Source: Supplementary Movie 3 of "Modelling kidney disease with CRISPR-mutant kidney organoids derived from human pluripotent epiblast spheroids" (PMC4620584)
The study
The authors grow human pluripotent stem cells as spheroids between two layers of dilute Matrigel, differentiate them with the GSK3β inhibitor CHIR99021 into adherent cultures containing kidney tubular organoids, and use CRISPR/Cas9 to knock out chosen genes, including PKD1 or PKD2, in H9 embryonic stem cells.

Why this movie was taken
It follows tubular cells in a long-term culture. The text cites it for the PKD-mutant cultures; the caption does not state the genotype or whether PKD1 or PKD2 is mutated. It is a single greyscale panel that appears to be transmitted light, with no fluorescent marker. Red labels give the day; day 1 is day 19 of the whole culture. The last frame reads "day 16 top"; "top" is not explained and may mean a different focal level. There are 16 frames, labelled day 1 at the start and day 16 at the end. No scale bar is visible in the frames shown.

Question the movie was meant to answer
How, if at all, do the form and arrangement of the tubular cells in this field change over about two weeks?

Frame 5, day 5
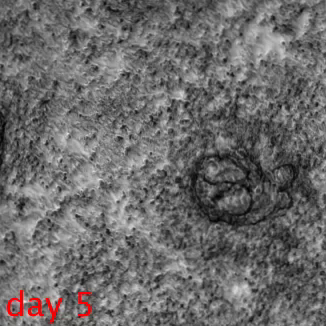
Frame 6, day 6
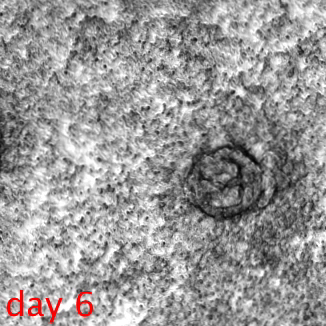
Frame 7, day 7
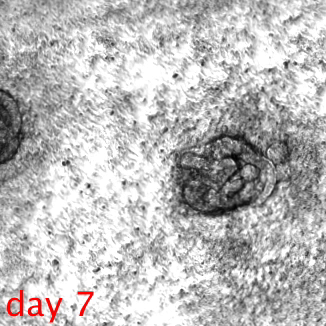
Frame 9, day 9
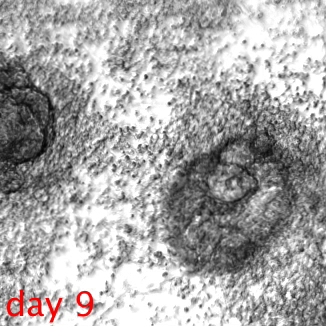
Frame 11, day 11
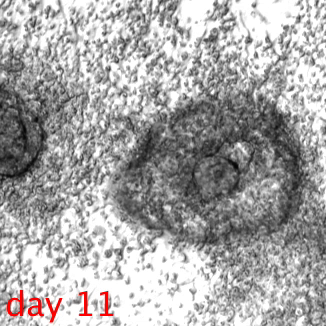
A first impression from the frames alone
The two organoids draw together for about a week, then partly separate as the sac inflates. Seen in frames: measured by eye, the distance from the first organoid's centre or knot to the second organoid's facing edge falls from roughly 70% of the field width on day 5 to about 60% on day 7, 55% on day 9, a little over 50% on days 10-12 and about 43% on day 13. It then rises to about 47-49% on days 14-16. Because this is a relative distance, reframing alone cannot produce it. The earlier notes treated the second organoid's movement as an advance followed by reframing, and did not describe a long convergence with a rebound. Known: stromal cells can contract matrix and pull embedded tissues together. Inference: traction through the carpet may bring the organoids together until the expanding sac pushes back or loosens its attachment. Growth of the second organoid toward the first could explain part of the approach, but its visible edge keeps a similar curvature.

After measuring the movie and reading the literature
Two kidney organoids end closer; rebound not established
In the one pair of neighbouring lab-grown kidney organoids seen here, spacing shrinks by about a fifth over five days, but the later 'separation' is within measuring error and the gap between their facing surfaces never reopens; whether tissue pulled them together was not testable.

First, what could not be tested. The claim needs the carpet's movement, and daily frames could not be registered: matches were mostly weak or near a rotated-frame null, although a synthetic shift was recovered. So which organoid moved, and whether the carpet pulled, is unknown. The rebound was testable and came out against the claim.

The movie follows a coiled tubular organoid that becomes a lobed cyst, with one neighbour at the left margin: one pair, one movie.

The approach is seen. Distance from the coil or inner ring to the neighbour's facing edge falls from 224 px (range 201-229) on day 5 to 174 px (155-179) on day 10, and reframing cannot alter a relative distance. Three cautions apply. The landmark changes from whole coil to small ring at day 8. Ring fits on days 9-10 are weak. The neighbour's best-fit radius does not rise on days 7-10 (44, 42, 40, 36 px), but its ranges are wide and most of it lies outside the frame, so growth toward the first is unlikely rather than excluded.

The rebound is not established. Days 13, 14 and 16 give 135, 158 and 160 px with overlapping ranges, and the minimum rests on day 13, where the ring is most ambiguous and the carpet texture differs. The gap between the facing surfaces never reopens: 155, 136, 136, 111, 89 and 73 px on days 7-12, about 40-50 on day 13 (read from the profile after the detector failed), then 36 and 34. Cyst growth closes much of this gap. The later 'separation' is therefore a wandering landmark inside a swelling cyst. The paper says cysts are tethered but move under vibration; that tilt or focus shifts the ring is inference.

In movie 1, 0 of 5 organoid pairs converges similarly, and one drifts apart by 17%. It is younger and of unstated genotype, so it is weak evidence against a general pull.

The paper cites this movie only for cysts arising from tubules. Figs 2, 7 and 8 and Supplementary Figs 3, 4, 5, 7 and 8 show no spacing measurements. Supplementary Fig. 4c shows neurite strands between clusters, a possible tether with no evidence here.

The nearest opened paper reports chick gut organoids moving together and fusing in Matrigel, with fusion prevented by ROCK inhibition. Later PKD work shows tubules remaining inside peripheral cysts, matching the knot. What is left is small: one pair that ended closer, cause unknown. Wide-field imaging with fixed fiducials and a contractility inhibitor would decide.

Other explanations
1) Carpet traction followed by recoil: about 5% for both parts; about 20-25% that traction contributes to the approach. For: both bodies lie in a dense carpet. Against: carpet strain could not be measured, rebound within error, gap never reopens, 0 of 5 pairs converge in movie 1. 2) Landmark switch, ring ambiguity and focus account for all of it: about 20%. For: fit ranges 16-49 px; landmark changes at day 8. Against: day 5 and 10 ranges do not overlap. 3) Growth of the second organoid toward the first: about 15%. Against: best radius does not rise on days 7-10; but ranges are wide and most of it is outside the frame. 4) Magnification change: under 5%; no direct test, only similar radius and grain. 5) Reframing alone: excluded for a relative distance. 6) Neurite bundles linking neighbouring clusters: Supplementary Fig. 4c shows TUJ1+ strands between clusters in these cultures; a possible tether, no evidence in this field.

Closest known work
Nearest opened: PMC6514079: chicken intestinal organoids in Matrigel move (mean 292 um in 24 h), toward one another, and fuse; ROCK inhibition prevents fusion. Same: organoids closing distance in matrix. Differs: species, tissue, hours rather than days, free movement in gel, no carpet. PMC9789147 (opened, passages): PKD organoids in adherent culture form peripheral cysts with tubules visible inside; same system and accounts for the internal knot; no spacing in the passages read. PMC7192581 (opening only): tumour spheroids contract collagen. PMC9617469 (opening only): self-condensation through actomyosin contraction. Left as new: only that one pair of human kidney organoids on a cell carpet ended closer over about five days, cause unknown.

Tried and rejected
Masked carpet cross-correlation at four scales: one synthetic shift recovered at r 0.97, but real day pairs mostly weak and inconsistent between scales; the best (day 14 to 16, finest scale) was not reproduced by block matching. Block matching with a 180-degree-rotated null: mostly near null or inconsistent, 'gap' block contaminated by the cyst wall. Circle fit failed on days 6 and 13. Wall detector failed on day 13. My earlier by-eye wall gaps for days 7-12 (150 to 65-70 px) are replaced by; the earlier statement that growth is ruled out is weakened because radius ranges are wide. Searches found no report of spacing between kidney organoids; eight title-and-abstract searches are not proof of absence.

